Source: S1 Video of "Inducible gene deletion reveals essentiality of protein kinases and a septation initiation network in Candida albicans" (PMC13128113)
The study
The authors use inducible gene deletion, in which a recombinase cuts out the last copy of a gene, and auxin-induced protein depletion to ask whether selected protein kinases are needed for growth and viability, and what cells look like without them.

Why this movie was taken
It is the wild-type reference (strain SC5314, no kinase gene deleted) for companion movies of kinase deletion mutants. Cells were treated like the mutants: grown overnight in YCB-BSA-YE medium (which induces the recombinase in the mutant strains), diluted in water, placed in a culture dish, covered with a YPD agar pad and kept at 30°C. Single panel, transmitted light (DIC) on an inverted microscope, greyscale; no fluorescent marker. One image every 5 min; the printed clock appears to be hours:minutes and ends at 09:55. No scale bar is visible in the frames supplied.

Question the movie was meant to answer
How do wild-type cells grow and divide under these conditions, and what shape do the cells have over time?

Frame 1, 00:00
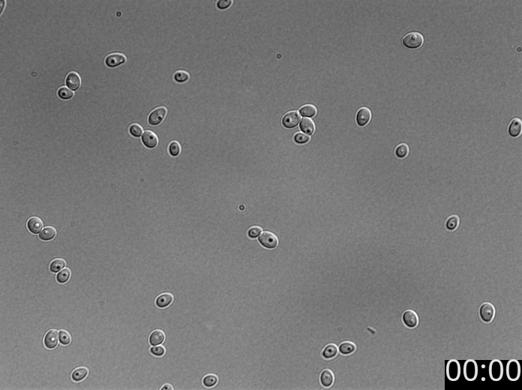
These are wild-type *Candida albicans* cells in the yeast form, each a walled ovoid that normally multiplies by budding. Polarised actin and secretion deliver membrane and wall enzymes to one site, a bud grows there, the nucleus divides between mother and bud, and a septum then separates the two. Protein kinases such as the cyclin-dependent and polarity kinases are known to time and direct these steps. The same fungus can also keep growth at the tip and form pseudohyphae or hyphae, typically at 37°C or with serum; 30°C on rich YPD usually favours yeast growth. With every kinase gene intact, this strain sets the growth rate and cell shape against which the deletion mutants will be judged.

At the start, the cells look like a population just leaving an overnight culture: sparse, smooth ovoids, single or in pairs, with one cluster of four and no filaments. Many pairs have a smaller partner, consistent with daughters still attached to mothers, although a single still image cannot tell a late bud from a separated neighbour. Most cells contain one small dark or bright spot, probably a granule within the vacuole, its contrast depending on focus. Cells are probably largely resting or slow-growing, about to sense fresh glucose and amino acids and re-enter the cycle.

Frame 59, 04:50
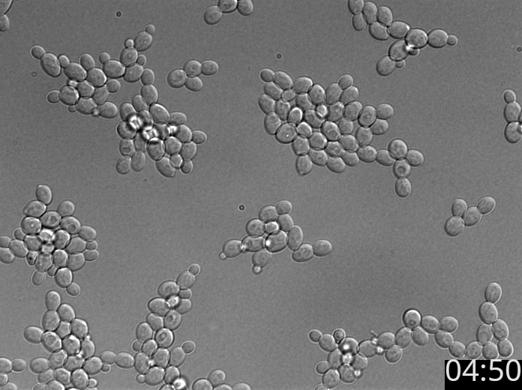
The cells have left stationary phase and entered rapid budding growth. For about 95 minutes they only swelled slightly, consistent with rebuilding ribosomes and metabolism on fresh glucose before passing Start, the G1 commitment point. The largest single cell buds first, at about 01:35–01:40; many have budded by 02:25, and daughters are budding by 03:15. Rough counts then suggest doubling about every 60–80 minutes, and the larger cell of the central pair buds at about 01:55, 02:55 and 03:55. Two small single cells budded only around 03:00–03:05, and each has now reached four cells, probably because small cells need longer to reach the size for Start, as in *S. cerevisiae* (PMC2756959).

Every bud rounds out into an ovoid with a constricted neck, so growth evidently switches from the tip to the whole bud surface; no hyphae form. Progeny stay touching in branched clusters, some now merging. A second layer is already starting: in one small cluster a bud emerged out of focus between crowded cells around 03:00 and was a full-sized raised cell by 03:45. The central pair's larger cell budded first at the pole opposite its old partner and next beside it, so that pair had probably already divided. The granules persisted in founders but are now seldom visible, perhaps consumed or diluted.

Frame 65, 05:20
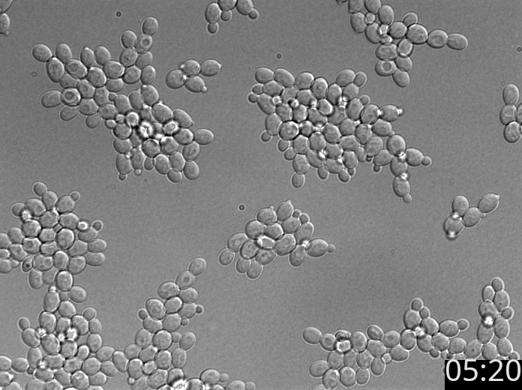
The colonies are passing through another round of budding, and cells within a colony tend to bud together. The large compact colony had few visible buds at 04:50; from about 04:55 they appear around its rim, and many edge cells carry one by 05:20. Bright points also appear at its inner cell junctions, probably buds emerging out of focus. The upper-left colony is in a different phase: it already had many small buds, which have now swelled to nearly full size. Relatives probably stay in step because they descend from cells that budded at similar times, without needing a signal between them.

Each bud first shows as a small point, consistent with polarised secretion, then rounds up. One on the compact colony's lower edge reaches over half its mother's length in about 25 minutes, so the points are buds rather than germ tubes. Both small four-cell clusters are starting to bud too. Growth shows no sign of slowing, and expanding neighbours are filling gaps and joining colonies.

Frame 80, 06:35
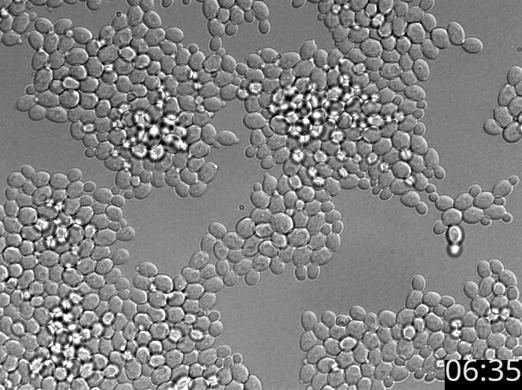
The colonies have gone through about one more doubling and keep building upward as well as sideways. Two daughters time the cycle. The out-of-focus bud on the right-hand four-cell cluster, which emerged at about 05:15, became a full-sized cell and carried its own bud by 06:15. A bud that emerged at the right edge of the upper-left colony around 05:30 has a pointed new bud by 06:35. Both fit a cycle of about 60–65 minutes, with new buds at the end away from the mother.

Out-of-focus patches in the colony centres enlarge steadily, supporting the earlier reading of the bright junction points as emerging buds. With a rigid dish below, hemmed-in cells probably bud or are pushed upward into a second layer against the yielding agar, even though the colonies are not yet enclosed. Rim cells still have free space; their growth has joined the compact colony to its neighbours, lastly the upper-left colony between 06:20 and 06:35. Despite crowding, visible cells remain ovoid, with no filaments and no clear slowing, so nutrients are probably not yet limiting.

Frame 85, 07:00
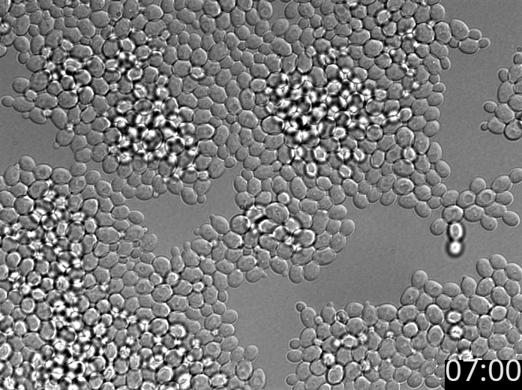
The colonies are turning growth into pressure, and crowded cells respond by changing position rather than growth form. The upper-left and compact colonies close most of the gap between them by about 06:55: the cell with the pointed bud at 06:35 reaches the opposite rim as that bud swells and its neighbours advance. Cells at this junction acquire flat, polygonal contacts, probably because turgid walls press on one another; they remain short, so this is not filamentation.

The central colony helps settle how second layers arise. A bright point appears between its two largest cells at about 06:40 and enlarges into a small cell by 07:00, as expected for a bud emerging into a crowded centre. Around it, large, older-looking cells gain shadows and bright outlines together at 06:45–06:50, indicating that existing cells are lifted or tilted. Budding and lifting therefore act together: a new cell without room beside its mother probably wedges its neighbours apart and up into the soft agar. Out-of-focus areas also expand in the other large colonies.

Free edges keep budding: the out-of-focus bud below the right-hand cluster, first seen by 06:20, is now approaching its mother's size. Growth shows no clear slowing.

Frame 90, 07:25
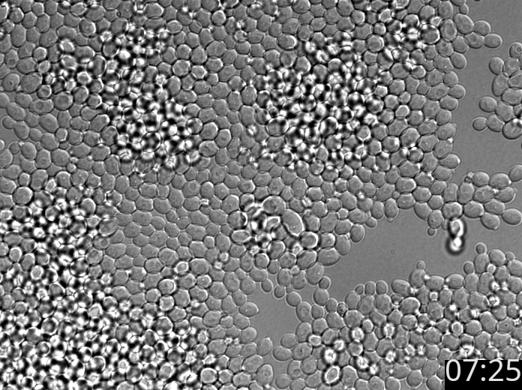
The merging colonies now behave as one expanding sheet, with growth throughout their interiors pushing the rims outward. Rims of the upper-left, lower-left and central colonies converge and eliminate the space between them by about 07:20. Cells slide in as rows, so the closure is probably collective pushing as well as local budding; yeast cells have no motility of their own. By 07:25 the central colony also reaches the lower-right one, nearly enclosing a pocket of free space.

Cells in the closed gap pack into a flat, almost gapless mosaic, with turgid walls probably flattening against one another. Meanwhile the out-of-focus zones spread, most clearly in the lower-left colony, as expected if lateral confinement drives more cells into upper layers.

One long cell is now prominent in the central colony. It is most likely a daughter: it grew from the point that appeared between the two largest cells at about 06:40, meets one of those founders at a narrow neck, and lengthens steadily from about half the founder's length at 07:00 to more than its full length. It is now about twice as long as wide, perhaps because neighbours squeeze it from the sides; it forms no chain or hypha. Rim cells remain ovoid and keep budding, without clear slowing.

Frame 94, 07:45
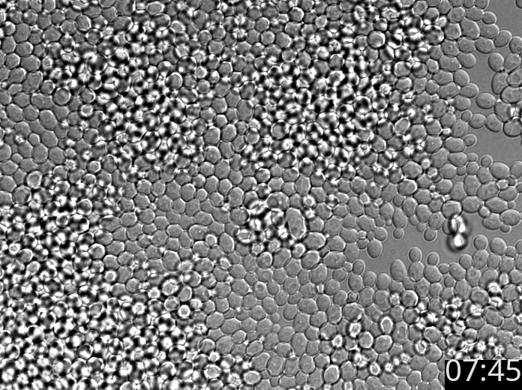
The sheet is running out of lateral space, so more of its growth is going into upper layers. The pocket between the lower-left, central and lower-right colonies shrinks from its edges and is gone by about 07:40. That takes some 15 minutes, far less than a 65-minute cycle, so cells pushed in from behind must have helped local budding fill it. The wedge beside it also narrows, and the right-hand cluster now appears to touch the main sheet.

The out-of-focus zones of the upper-left and compact colonies widen toward each other. At their margins, bright points appear between flat cells and some cells gain bright outlines, so upward budding and lifting of existing cells probably both contribute.

The long daughter in the central colony has almost stopped lengthening and widens slightly, as a finished bud would, which argues against filamentation. It swings a little within the plane of the sheet, probably pushed round by its neighbours. The upper cell of the raised mother–bud pair has grown a lobe on its flank since about 07:25, probably its next bud roughly 70 minutes after the last. Free rims carry many new small buds, so the cycle continues where cells can be followed; division rate inside the layered regions cannot be judged.

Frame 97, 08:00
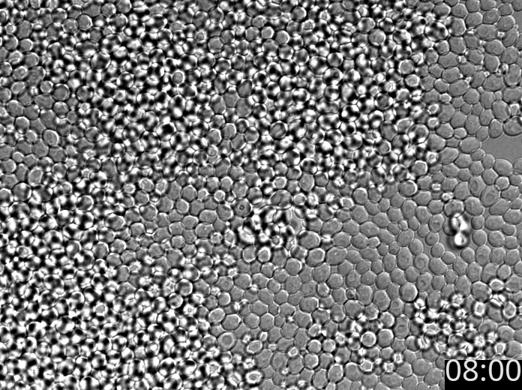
Most of the cells in view now form one confined sheet, and layering follows gap closure after a delay. The wedge between the central, right-hand and lower-right colonies shrinks to a small hole by 07:55 and is filled by 08:00, apart from slivers beside the raised cells. This is again too fast for division alone, so cells must be pushed in from behind. Its ovoid cells and buds pack into a flat, many-sided mosaic, still one layer thick. By contrast, the junction between the upper-left and compact colonies, nearly closed about an hour ago, is now mostly layered. Pressure probably builds there over roughly one cell cycle before cells rise.

The layered front also advances from the lower-left colony, as bright points appear between flat cells and nearby cells gain bright outlines. The long daughter in the central colony blurs as new bright outlines cross its edges, so it is probably being overlain or lifted. The raised, out-of-focus group on the right barely moves while flat cells surround it, so it probably sits above the sheet. Visible cells remain short apart from that daughter, without filaments, but crowding now obscures most individual divisions.

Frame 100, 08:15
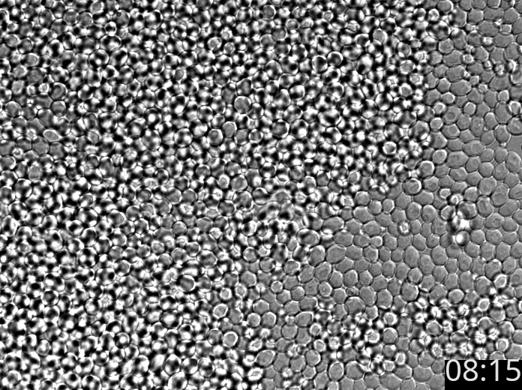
The sheet is thickening fastest where it is hemmed in on all sides. The layered zones of the lower-left, upper-left and compact colonies have nearly fused across the flat mosaic between them, leaving scattered flat cells and a shrinking patch toward the left. That junction closed by about 07:20, so its delay of roughly 55 minutes supports the earlier estimate of about one cell cycle from closure to layering. Bright points and outlines keep appearing among the remaining flat cells before they are obscured, consistent with upward budding plus lifting.

By contrast, the compact colony's outer layered front barely advances into the right-hand monolayer. Cells there have been able to spread into the free gap at the sheet's edge, which probably relieved pressure, but that outlet is now almost filled. The upper cell of the raised mother–bud pair gains an extra bright lobe by 08:10–08:15, possibly a new bud. Visible cells stay short, with no filaments; layering prevents any reliable estimate of division rate.

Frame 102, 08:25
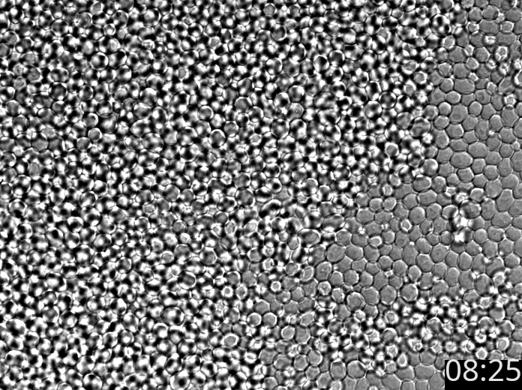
Layers in the merged left part of the sheet are now building upward with little sideways movement. Landmark cells within the lower-left layered zone shift by only a fraction of a cell diameter in ten minutes, while the flat cells around them acquire bright outlines or bright points and then lose their clear edges. With lateral room exhausted, growth there probably goes mainly into lifting and upward budding. Only a few flat cells remain at the old upper-left/lower-left junction, and the central colony's raised centre is joining the layered mass.

The right-hand monolayer responds unevenly. Beside its last free gap, filled at about 08:20, nearly all cells are still flat, and the border with the compact colony has moved by less than about one cell. In the stretch beyond that gap, small bright points between flat cells have grown into bright-outlined cells, and more than half of the area is now layered from within. This fits the gap having relieved pressure next to it, although cells beyond it may simply be further ahead. The mosaic filled at 08:00 is still mostly flat after 25 minutes. Near it, the lower-right layered patches are coalescing. Several broad ovals show in the central colony, probably lifted or tilted cells; no filaments appear.

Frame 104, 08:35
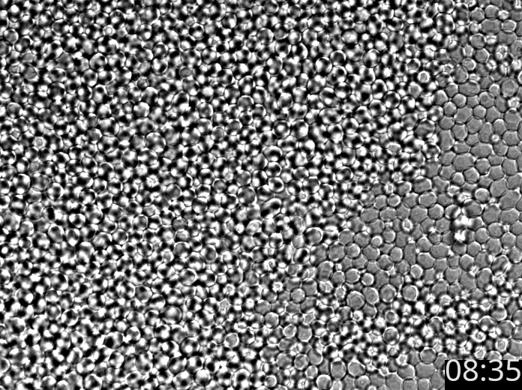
The layering response is now reaching the mosaic that filled at 08:00. About 30–35 minutes after closure, its lower margin beside the lower-right colony is breaking up: several flat cells have gained bright outlines, small bright points sit between neighbours, and the layered zone has advanced by about a cell. This is earlier than the roughly one-cycle delay suggested before, although the mosaic's middle is still mostly flat. Probably an already thick neighbour speeds the process by pushing from the side or spilling over the edge.

On the left, the last flat cells at the old upper-left/lower-left junction have been lost into the layered mass. A broad cell within the lower-left zone stays almost in place while contrast changes around it, supporting mainly vertical rearrangement. Two of the central colony's broad ovals still hold crisp outlines, while others are harder to distinguish, probably as other cells cover or shift them.

Beside the filled gap, the right-hand monolayer still holds, with about four-fifths of its area flat and its border moving by less than about one cell. Beyond the gap, most of the monolayer is now layered by raised cells that appeared inside it. Resolvable cells remain short, without filaments.

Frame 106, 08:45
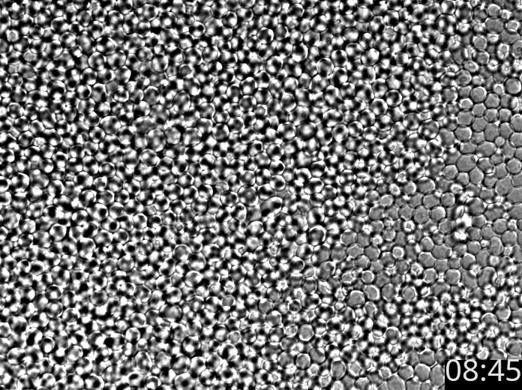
The right-hand monolayer is now yielding beside the filled gap as well. Its border with the compact colony, held there to less than about one cell of movement before, advances by roughly one cell by 08:45, and about half of the strip beside the gap shows raised cells. A large round cell at the margin shifts outward only about a third of a cell, so sideways pushing explains part of the advance. The rest comes from flat cells gaining bright outlines and losing their clear faces. This follows the filling of the last gap in view by about 25 minutes, later than in the stretch beyond the gap, consistent with that space having relieved pressure, although crowding beyond the field could also contribute.

The narrow flat strip running from the 08:00 mosaic toward the lower-right colony is largely lost. The mosaic's middle is breaking up too, about 40–45 minutes after closure: bright points now separate many of its cells, which gain bright outlines while hardly moving sideways. Layering therefore arises inside flat areas as well as spreading from thick neighbours.

One long oval in the central colony has kept a clear outline since about 08:20. It lies about two cells from the long daughter that became covered earlier, so it is a different cell. It stays in place without extending, which argues against a filament.

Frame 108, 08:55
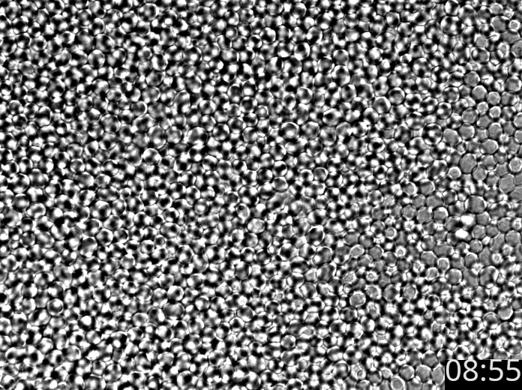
The last flat areas are disappearing from within as well as at their edges. About 55 minutes after the 08:00 mosaic closed, its middle is largely layered: most flat cells have gained bright outlines, bright points lie between them, and only interrupted groups keep plain faces. This is slightly sooner than the one-cycle delay suggested before. The right-hand monolayer also breaks up, and its once tight polygons become separated along most of the strip by bright points and bright-rimmed cells. Upward budding and lifting of crowded cells probably both contribute; focus cannot separate them.

In the lower-left layered zone, landmark cells stay almost in place while contrast changes around them, so rearrangement there remains mainly vertical. The central colony's long oval loses its clear outline from about 08:50, probably through tilting or being covered. The raised group on the right stays put; the upper lobe remains as a compact bright body while the cell beside it fades, so the suspected new bud is still plausible but its outline can no longer be traced. No filaments are visible.

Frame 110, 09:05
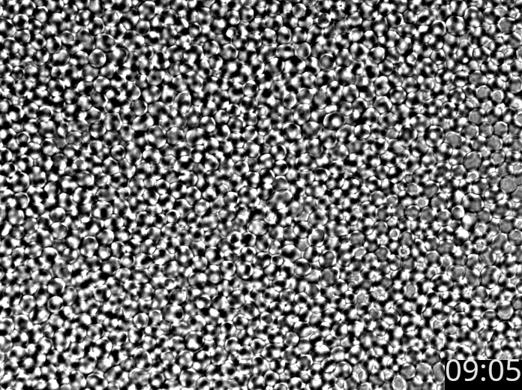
The sheet is completing its change from one layer to several, and its last large monolayer is giving way throughout rather than only at its border. The loss is gradual: the right-hand monolayer was already interrupted at 08:55, keeps only scattered groups of flat cells at 09:00, and has fewer still at 09:05, separated by bright points and bright-rimmed neighbours. The remaining flat cells shift by less than about half a cell in ten minutes, so little of this loss is sideways invasion. Lifting and upward budding inside the strip probably dominate. Some flat cells near the lower edge stay clear, arguing against a general focus drift.

Near-complete layering here comes about 40 minutes after the last visible gap filled, so the one-cycle delay is only approximate. The 08:00 mosaic is now reduced to isolated flat cells, and the raised pair stands out less as its surroundings become layered. In the lower-left zone, a dark-centred round cell stays nearly fixed while contrast around it changes, again consistent with vertical rearrangement. No filaments are visible.

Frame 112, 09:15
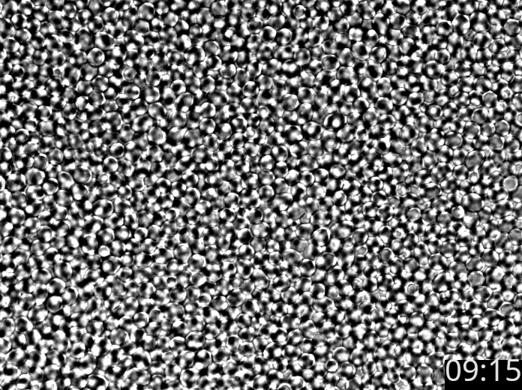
The yeast have nearly finished turning the sheet into a continuous multilayer, so growth in view is now almost entirely vertical. The right-hand monolayer's remaining flat cells drop from scattered groups to a few isolated ones, and most of the flat cells near the lower edge gain bright outlines or vanish among bright points by 09:15. Because those lower cells were the earlier focus check, a slight focus change can no longer be excluded as a contributor.

Older landmarks in the upper-left, lower-left and compact-colony zones, including the dark-centred round cell, barely move. Crowded cells there seem held in place by their neighbours, while new material probably accumulates above or below. On the left, several large round cells acquire crisp outlines in place between 09:10 and 09:15, too fast for growth; they were probably tilted or lifted into focus, or uncovered. Resolvable cells stay round or ovoid with no visible filaments; divisions cannot be counted.

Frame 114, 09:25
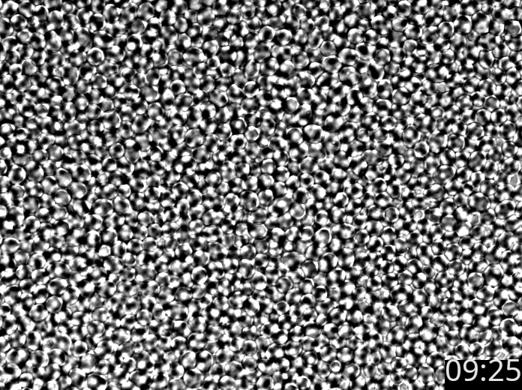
The sheet has passed its main transition and now rearranges within a crowded multilayer. Few flat faces remain, mostly near the right edge; one large flat cell there narrows over ten minutes, probably as neighbours lift, tilt or cover it.

In the lower-left layered zone, the dark-centred round cell and a small, very bright cell below it stay almost fixed, while cells around them change from one five-minute image to the next. In a nearby group, some large round cells lose crisp outlines as adjacent ones gain them. Opposite changes in neighbours are hard to explain by focus drift alone and suggest small individual shifts in height or tilt, too fast to be growth. Continued budding could drive these shifts through turgor-generated pressure, but individual buds cannot be followed, so the images no longer show whether division is steady or slowing, for example from local nutrient or oxygen shortage.

Outlines that can be resolved remain round or ovoid, with no visible filaments even under this crowding.

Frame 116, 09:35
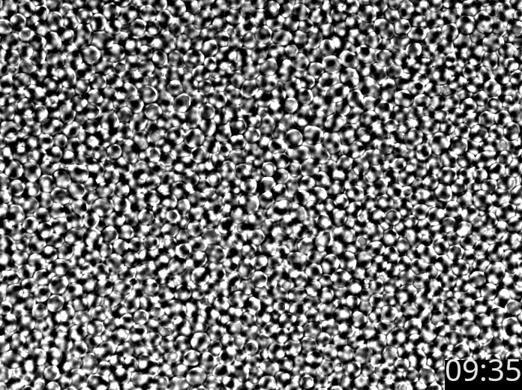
The multilayer keeps rearranging in height while its cells stay locked sideways, as expected if budding continues inside a tightly packed mass. In the lower-left layered zone, the dark-centred round cell stays nearly fixed. The small, very bright cell below it, a stable landmark until 09:25, is no longer recognisable by 09:30, probably because it tilted, changed height or was covered.

Between 09:30 and 09:35, several large round cells in the upper-left zone gain crisp outlines where none were clear before. Five minutes is too short to grow such cells, so they probably moved into the plane of view. Because many appear together, a small focus change or a slight shift of the whole layer could contribute.

The large flat cell at the right edge narrows to a sliver, so remnants of the first layer are still being lost from view. Resolvable outlines stay round or ovoid, with no visible filaments. Division rate still cannot be read.

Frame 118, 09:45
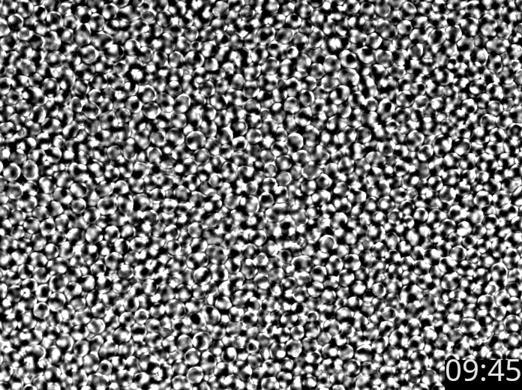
The packed multilayer shows no new change in growth form. It keeps rearranging mainly in height while neighbours hold cells in place sideways. A large round cell in the centre of the field and another in the upper-left zone move by only a small part of their own width in ten minutes.

In the lower-left zone, a round cell with a clear outline appears by 09:40 beside a neighbour that hardly moves, and both are still there at 09:45. A whole cell cannot grow in five minutes, so it was probably lifted, tilted or uncovered. More outlines sharpen in this zone by 09:45. Continued budding could supply the push, but a small shift of the whole layer or of focus could explain part of the wider sharpening.

Cells that can be resolved remain round or ovoid, with no visible filaments, so dense crowding has not visibly switched this strain out of yeast growth. Overlap still hides individual buds, leaving the current division rate unknown.

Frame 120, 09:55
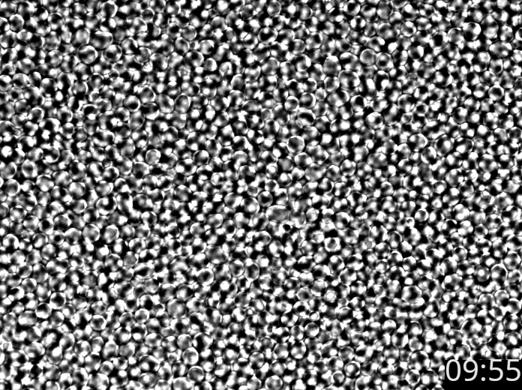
The packed yeast mass ends the movie still rearranging in height and tilt, with little sideways movement. The round cell near the centre of the field and a neighbouring pair at the left edge shift by only a fraction of a cell width in ten minutes. Meanwhile a broad, pale oval emerges just below the centre by 09:50 and remains at 09:55. That is too fast for growth of a whole cell, so it was probably lifted, tilted or uncovered. Continued budding could drive this, although passive settling or small focus changes could contribute.

Resolvable cells are still round or ovoid, without visible filaments. Over almost ten hours, these wild-type cells resumed budding after a lag, doubled roughly every 60–80 minutes while they could be followed, and turned separate colonies into a multilayer. That is the reference for the mutants: sustained proliferation as short yeast cells. Overlap hides whether division has slowed at the end and could conceal an occasional elongated cell.

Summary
*Candida albicans* yeast cells multiply by building each daughter at one polarised site, rounding it into an ovoid and separating from it by a septum. At 00:00 the cells were sparse ovoids, single or in small groups. They made no obvious buds for about 95 minutes, probably while rebuilding metabolism and reaching the size needed for Start; the largest single cell budded first and small ones not until about 03:00. By 02:25 many had budded, and by 03:15 daughters were budding too. Rough counts and followed cells suggest a cycle of about 60–80 minutes, nearest 60–65 where single cells were timed.

Colonies began joining from about 04:50, and by 07:25 cells in closed gaps had flat, polygonal contacts, probably pressed together by turgor-driven growth. A second layer began early: a bud emerged out of focus inside one small cluster around 03:00, and colony centres were clearly layered by 06:35, while free space remained. Layering accelerated as lateral room ran out, probably through both lifting and upward budding. By 08:25 most of the sheet was layered except toward the right, and by about 09:00–09:15 almost all of it was. From 08:00 the visible layer expanded sideways by only about 3% per hour, far less than a doubling per cycle, so continuing growth must have gone mainly upward. Until 09:55 the packed cells mainly changed height or tilt, with no visible filaments.

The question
The movie answers the question clearly for the first seven hours and partly afterwards. Wild-type cells resume growth after a lag, multiply by budding and remain round to ovoid. The 00:00 frame shows the starting shape, images from 02:25 to 06:35 show repeated budding, and 07:25 shows ovoid cells with buds at free rims and short polygonal cells where crowded. One crowded daughter, grown from 06:40 to 07:25, became about twice as long as wide and then stopped lengthening. No hyphae or pseudohyphal chains are visible.

From 08:25, and especially between 09:15 and 09:55, overlap hides individual divisions. Resolvable outlines stay round or ovoid, but late division rate, viability and occasional elongated cells cannot be judged. Kinase function is not tested here; this is the baseline.

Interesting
1. Flat areas become layered roughly 30–60 minutes after a gap closes, and in the right-hand monolayer the stretch beyond the last gap (more than half layered by 08:25) precedes the cells beside it (about 08:45). Pressure may build until cells rise. Closure is not required, however: colony centres layered earlier, and in a companion control movie (S4) they did so with free space all round. I am moderately confident in the pattern, less in the cause; confocal stacks of wall-stained cells under pads of different stiffness could test it.

2. Cells within a colony tend to bud together, while colonies differ in phase (04:50–05:20). Shared ancestry could explain this without signalling. I am moderately confident in the pattern; tracking lineages with a septin or nuclear marker, and comparing related with unrelated neighbours, would test whether contact matters.

3. Dense, compressed cells show no visible filamentation, although embedding in agar promotes filaments in this species, with most embedded colonies reported to form hyphae at 30°C in other work (PMC4454550). Rich medium or too little time under confinement may hold them in yeast form. I am fairly confident for resolvable cells only; longer imaging with a hypha-specific reporter such as HWP1, at varied temperature and confinement, would test this.

